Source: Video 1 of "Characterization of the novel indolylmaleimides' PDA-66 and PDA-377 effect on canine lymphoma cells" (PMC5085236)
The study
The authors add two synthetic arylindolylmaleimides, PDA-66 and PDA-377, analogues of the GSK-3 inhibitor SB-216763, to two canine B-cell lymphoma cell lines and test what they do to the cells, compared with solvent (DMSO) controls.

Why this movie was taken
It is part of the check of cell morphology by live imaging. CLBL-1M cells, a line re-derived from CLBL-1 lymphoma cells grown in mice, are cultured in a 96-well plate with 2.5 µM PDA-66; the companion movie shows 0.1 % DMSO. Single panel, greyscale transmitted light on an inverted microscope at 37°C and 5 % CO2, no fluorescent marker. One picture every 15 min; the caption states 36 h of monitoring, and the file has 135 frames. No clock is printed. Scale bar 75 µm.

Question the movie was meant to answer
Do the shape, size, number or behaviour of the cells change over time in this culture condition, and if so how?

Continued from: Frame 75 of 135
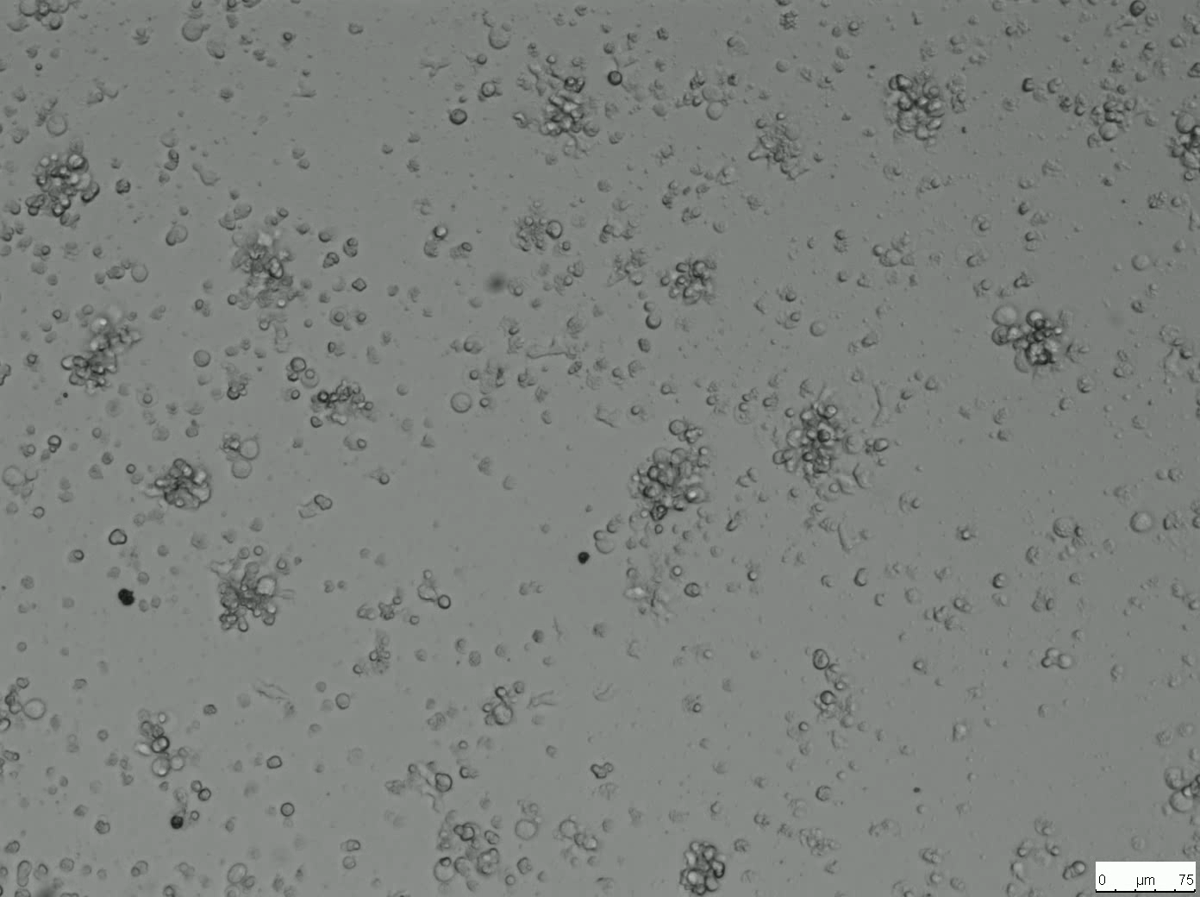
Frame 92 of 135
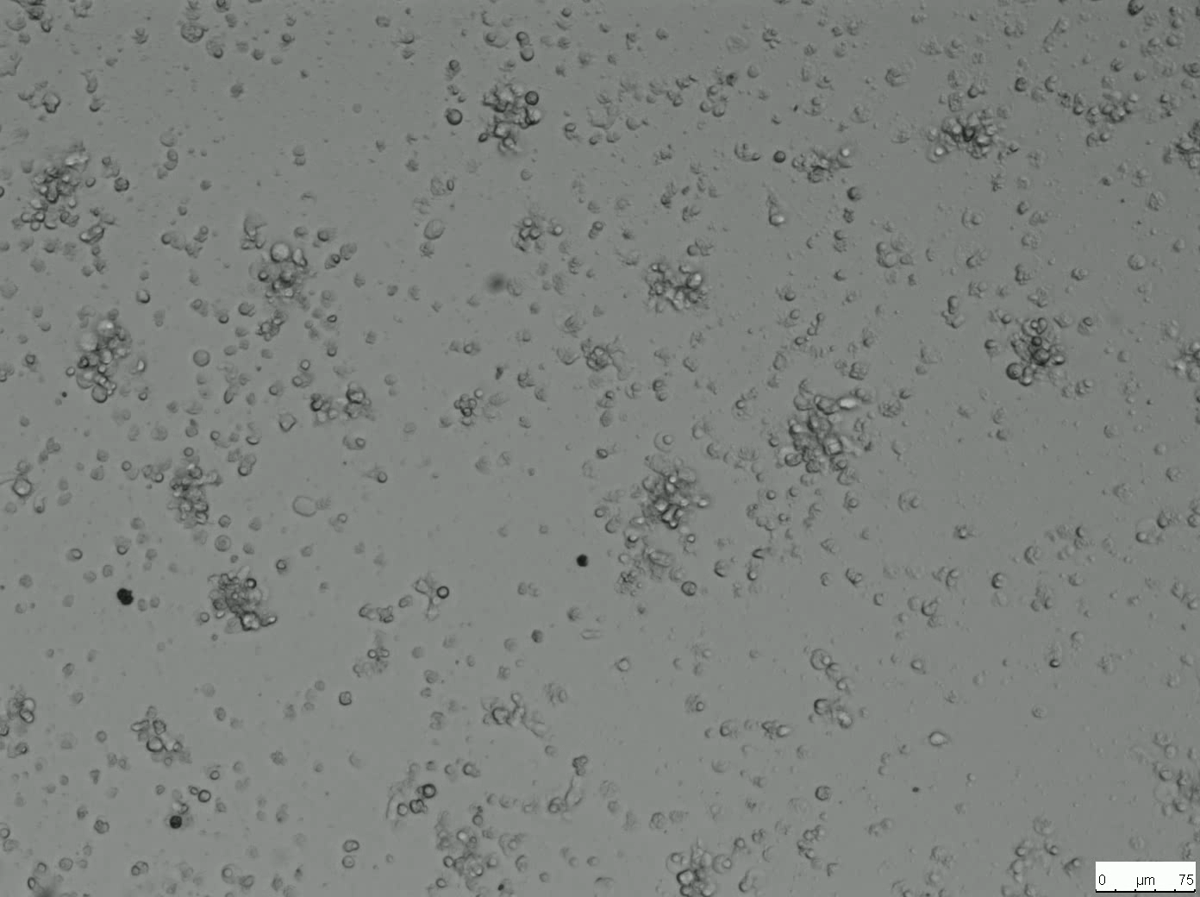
The lymphoma cells now mostly rework existing clusters rather than pool into larger ones, and round cells die after hours without dividing. Two isolated cells give the clearest histories so far. One, already round above the central clearing at the start, stays large and round on the spot for about three hours more, then within 15-30 minutes becomes a tight, grape-like group of small bodies. The second, at the foot of the upper-left cluster, is a tailed cell that becomes smooth and round within half an hour, stays so for just over three hours, then breaks into similar bodies between two pictures. A polarised cell that rounds, waits far longer than a normal mitosis and then fragments fits prolonged mitotic arrest ending in apoptosis, though only a DNA marker could prove the mitotic state. In prostate carcinoma cells, PDA-66 causes this kind of mitotic death by depolymerising microtubules (PMC7855975).

The central cluster leans toward its right-hand neighbour until they almost touch, then they separate. The upper-right cluster swings toward a smaller group, then withdraws about 50 µm in under an hour. Motility therefore persists within clusters, probably through actomyosin in tailed edge cells. Outside them, nearly three quarters of the isolated bodies no longer change place or outline between pictures.

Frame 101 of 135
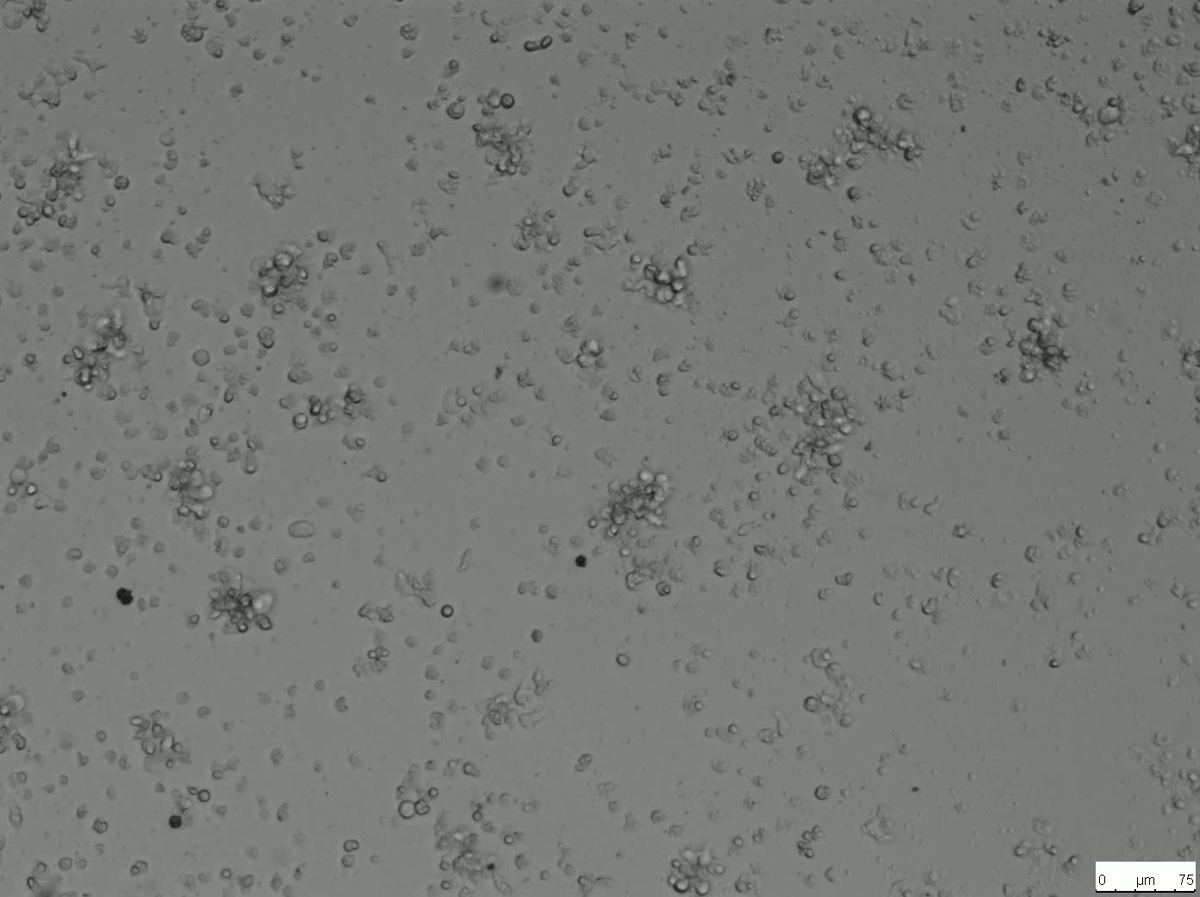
The lymphoma cells keep testing contacts between clusters without enlarging them much. Within the first 15 minutes, the central cluster moves about 50 µm toward its right-hand neighbour, stops short, returns, and then heads away. That neighbour spreads into a looser column with small bodies around it, so adhesion there is probably weakening, by members leaving or dying. In contrast, the upper-right cluster moves roughly 70 µm to the smaller group it earlier withdrew from, and this time stays beside it for two hours. The same movement can therefore end in separation or lasting contact, which fits chance traction and variable adhesion better than a shared cue.

Above the central cluster, a few tailed cells round into a tight knot that ends as two or three pale cells. Division is possible, but gathering of existing cells is as likely, because no furrow is visible. Such activity is now confined to a minority: many cluster-edge cells still form tails, but almost four in five isolated bodies between the clusters keep the same place and outline from picture to picture, so single-cell motility has largely failed. The deaths have accumulated cell by cell rather than all at once.

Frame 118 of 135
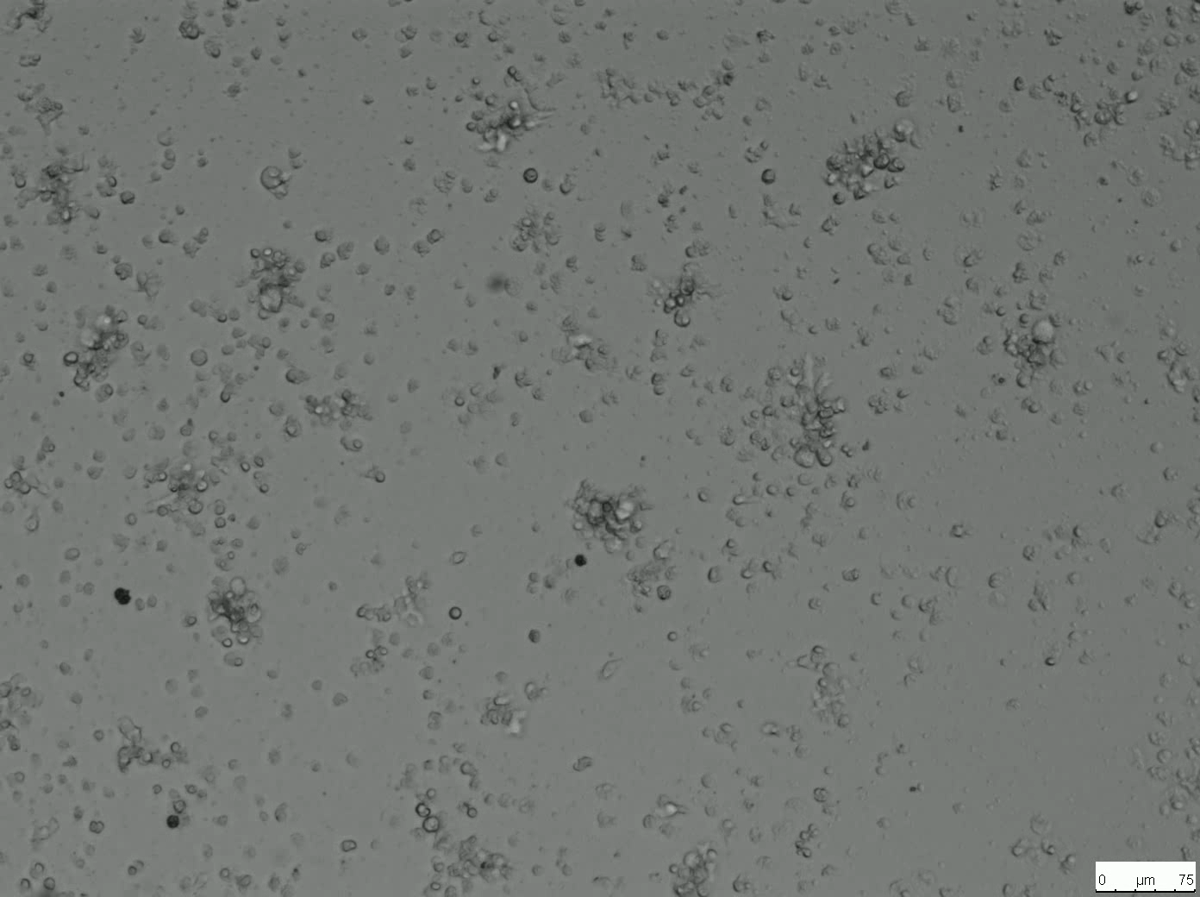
The surviving lymphoma cells remain motile and adhesive within clusters, and some still round up and swell. The upper-right cluster joins the smaller group beside it within 45 minutes, is drawn out into a column, then compacts again, so this contact holds under traction. The central cluster's right-hand neighbour keeps extending elongated cells and stays together, so its looseness did not lead to the break-up I suspected.

A large, smooth, pale round cell appears at the central cluster's edge and lasts at least 45 minutes; by the end similar ones, about 20 µm across, sit on the right-hand cluster and in a small tailed group at upper left, where the cell has been round for over an hour. Mitotic rounding, arrest or early swelling all fit, and no furrow is visible. A dark-rimmed round cell beside the upper-middle cluster is left isolated and then stays put for over an hour, probably having lost polarity and adhesion. Above the central cluster, elongated cells replace the pale knot, consistent with re-polarisation or exchange.

Between the clusters the floor is now mainly occupied by inert bodies: about four in five isolated bodies do not move or change outline in 15 minutes, and even clusters change shape less than before. Rounding is sporadic, but loss of active cells is now culture-wide.

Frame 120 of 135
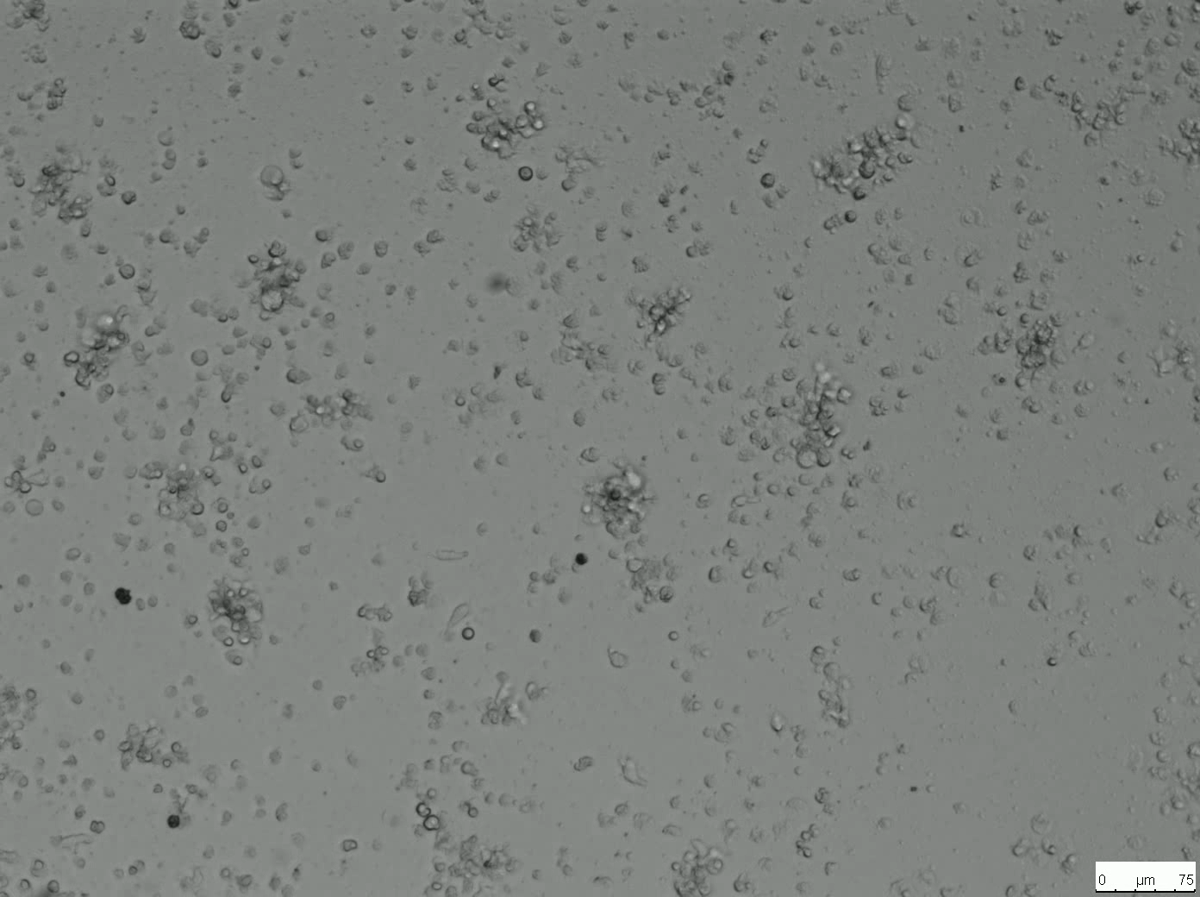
A minority of lymphoma cells, mostly in clusters, still re-polarise within minutes, while most isolated bodies between them do not move. At the upper-middle cluster, long cells splay outward like a fan in the first 15 minutes, then draw in, leaving a compact group edged by round cells. Such fast retraction fits actomyosin contraction or detachment of trailing ends, and shows that a rounded outline here need not mean mitosis or death. The upper-right cluster stretches away from a dark-rimmed round cell at its lower edge, leaving it behind, so weakly adherent members can be dropped as the group shifts.

The pale round cells differ in persistence. The one on the far-right cluster, visible for at least half an hour, is gone within 15 minutes; it may have divided, ruptured, re-polarised or been covered. Those at the base of the central cluster's right-hand neighbour and at upper left persist, the latter now round for about two hours, longer than a normal mitosis. Below the central clearing, a dark-rimmed cell that had stayed put shifts about 20 µm as an elongated cell comes alongside, so it was probably pushed rather than crawling.

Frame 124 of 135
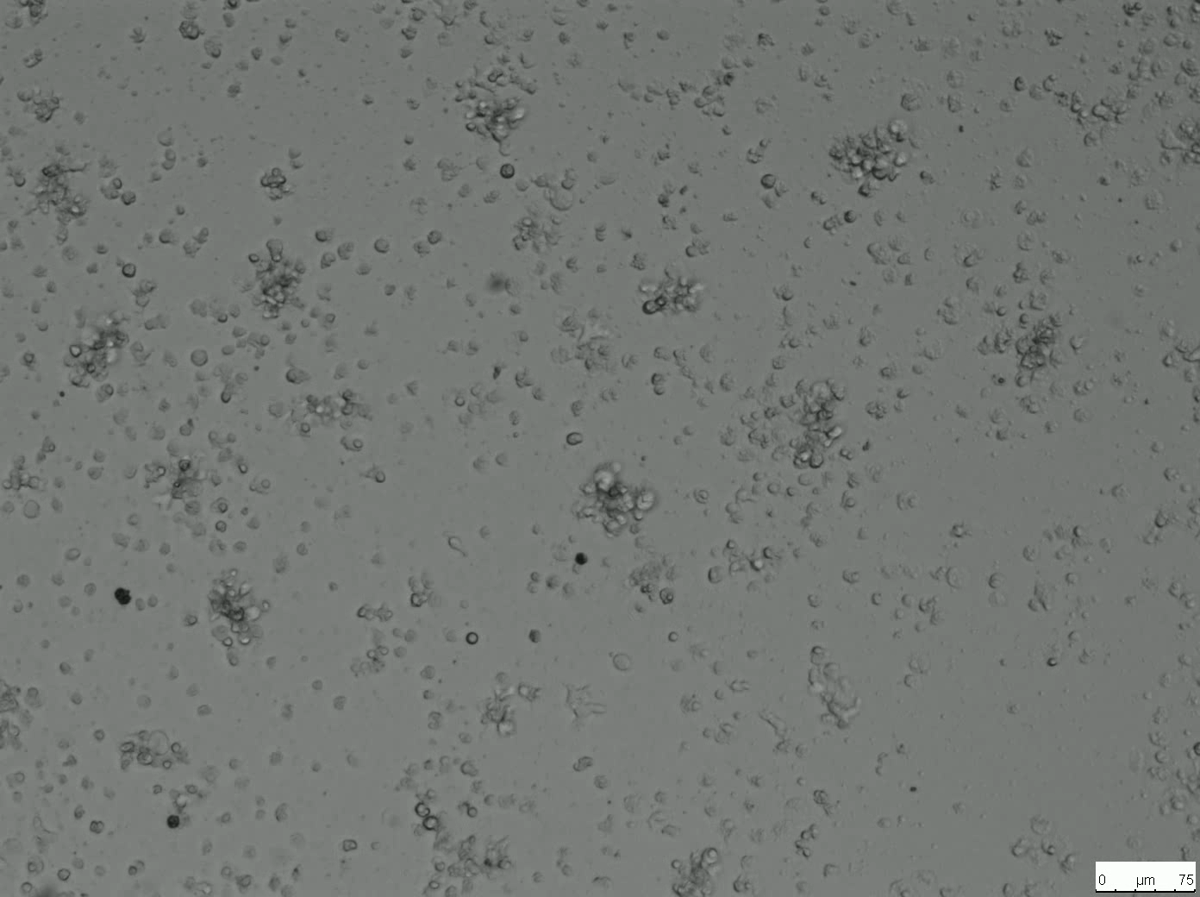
The remaining lymphoma cells keep rounding and swelling one by one, and their fates diverge. The persistent pale cell in the small upper-left group breaks up: smooth and round for just over two hours, it becomes within 15 minutes a tight knot of small, dark-rimmed bodies on the same spot. This fits apoptosis after prolonged rounding, as two isolated cells did earlier. At the top of the central cluster, one large pale cell stands out after 15 minutes and two sit side by side after 30. By the end, one remains there and another lies at the cluster's flank, about 35 µm away. Division is possible, but without a furrow, two cells rounding separately or being carried by moving neighbours fits equally well. Another swells within half an hour among tailed cells below the upper-middle cluster.

The upper-right cluster shortens from a column to a compact group, probably by actomyosin contraction. The dark-rimmed cell shed near the upper-middle cluster creeps steadily about 13 µm away while a similar cell stays still, so it is not truly fixed; weak residual motility or passive drag could explain this. Motility is otherwise confined largely to the clusters and a few crawling cells, since about 84% of the isolated bodies stay unchanged between pictures.

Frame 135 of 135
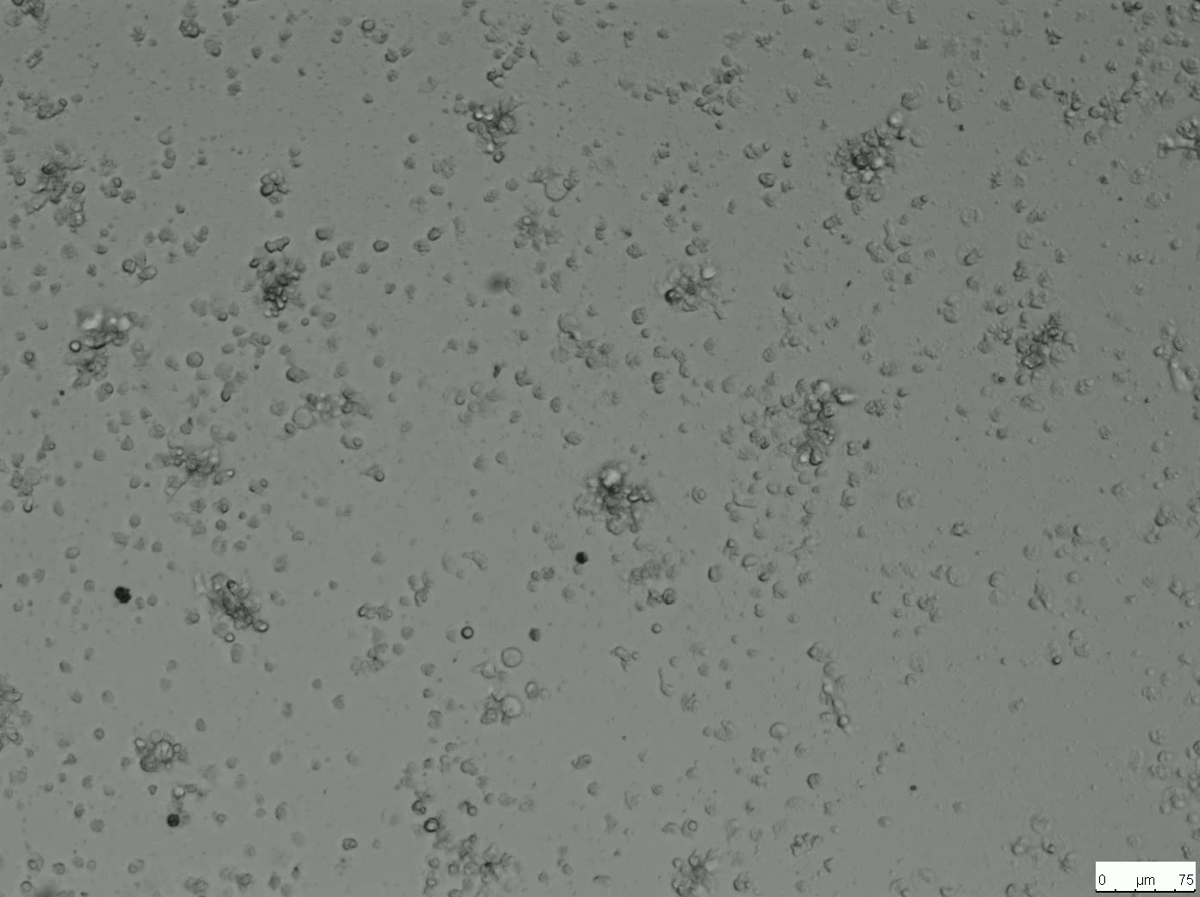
The lymphoma culture ends with little activity left: only some cluster cells and a few isolated ones still move, round or swell. The large pale cell at the top of the central cluster appears to persist through nearly three hours, while its flank partner is gone within half an hour. If it is the same cell, that fits mitotic arrest or swelling better than normal division. New pale cells, about 15–20 µm across, appear beside the tailed group below the central clearing and at a left-hand group, with no visible furrow.

The shed dark-rimmed cell below the upper-middle cluster holds its place for almost two hours, then disappears within half an hour, leaving at most a small body; death or uptake into the cluster could explain this. Nearby, the middle cluster shifts and throws out tails, so edge-cell actomyosin probably still works. Elsewhere, about 84% of isolated bodies do not change between pictures, and most clusters now keep nearly the same outline, so their traction has weakened too.

Over about 33 hours, the culture first aggregated and then lost most of its moving cells, gradually rather than in one wave. Long rounding followed by fragmentation makes failed mitosis a likely route, but a DNA marker would be needed to confirm it.

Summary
CLBL-1M lymphoma cells begin as motile, weakly adhesive cells. Polarised cells extend tails, crawl, collide and adhere, probably through cortical actomyosin and reversible cell-cell adhesion. They aggregate by about 5 h, form thick clusters by 9.5 h, and merge until about 18.5 h. From about 10 h, large pale round cells break into grape-like bodies, most likely by apoptosis. Three cells followed closely stayed round for about 2-3.5 h before fragmenting; two of them were seen as tailed cells before rounding. One other round cell most likely divided at about 10.75 h, giving two tailed daughters. Activity fails gradually: bodies outside clusters that keep place and outline over 15 minutes rise from about a quarter at the start to half by 14 h, three quarters by 22 h and about 84% at the end. Clusters also become sluggish. Three dark debris particles shifted about 40–55 µm by 9.5 h, partly when cells touched them, which argues against uniform flow.

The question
The movie answers it clearly for shape and behaviour, less so for number. Dispersed, often elongated cells (frame 1) gather into clusters (frame 39); large round cells accumulate, then fragment (frames 39–42, 75–92, 120–124); and the floor fills with small, immobile bodies (frames 75, 118, 135). In the companion movie, cells also aggregate, so aggregation is not a drug effect. There, however, the cells cover more and more of the floor, clusters grow much larger, single cells stay tailed, and only a few per cent of isolated bodies are static at the end. Two pale cells followed there were round for about 30-45 minutes before two small cells took their place. Only one of these two files looks like a growing solvent control, so this one is very probably the PDA-66 culture. The contrast supports loss of growth, prolonged rounding and death under PDA-66, although it compares one well with one well. Crowding still prevents a total count.

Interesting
First, rounded cells often wait hours and then fragment. This fits mitotic arrest ending in death: in prostate carcinoma cells PDA-66 causes mitotic death through microtubule depolymerisation (PMC7855975), and it arrests some leukaemia lines in G2 (PMC3922486). The sequence is sure for the cells followed; the mitotic state is inferred. A DNA marker, a FUCCI reporter and annexin V, imaged every 2–3 minutes, would test it.

Second, the last active, tailed cells are mostly in clusters, while bodies outside are largely immobile (frames 118, 135). Clusters may support survival, or living cells may simply gather there; the pattern is fairly sure, the cause is not. Blocking LFA-1 or ICAM-1, with a caspase reporter, would test this.

Third, clusters move as groups, reverse direction and can drag debris (about 80 µm between frames 46 and 58). Uncoordinated pulling by edge cells could explain this; movement is clear, mechanism is a guess. Sparse membrane labelling, myosin or ROCK inhibition, and traction measurements would test it.

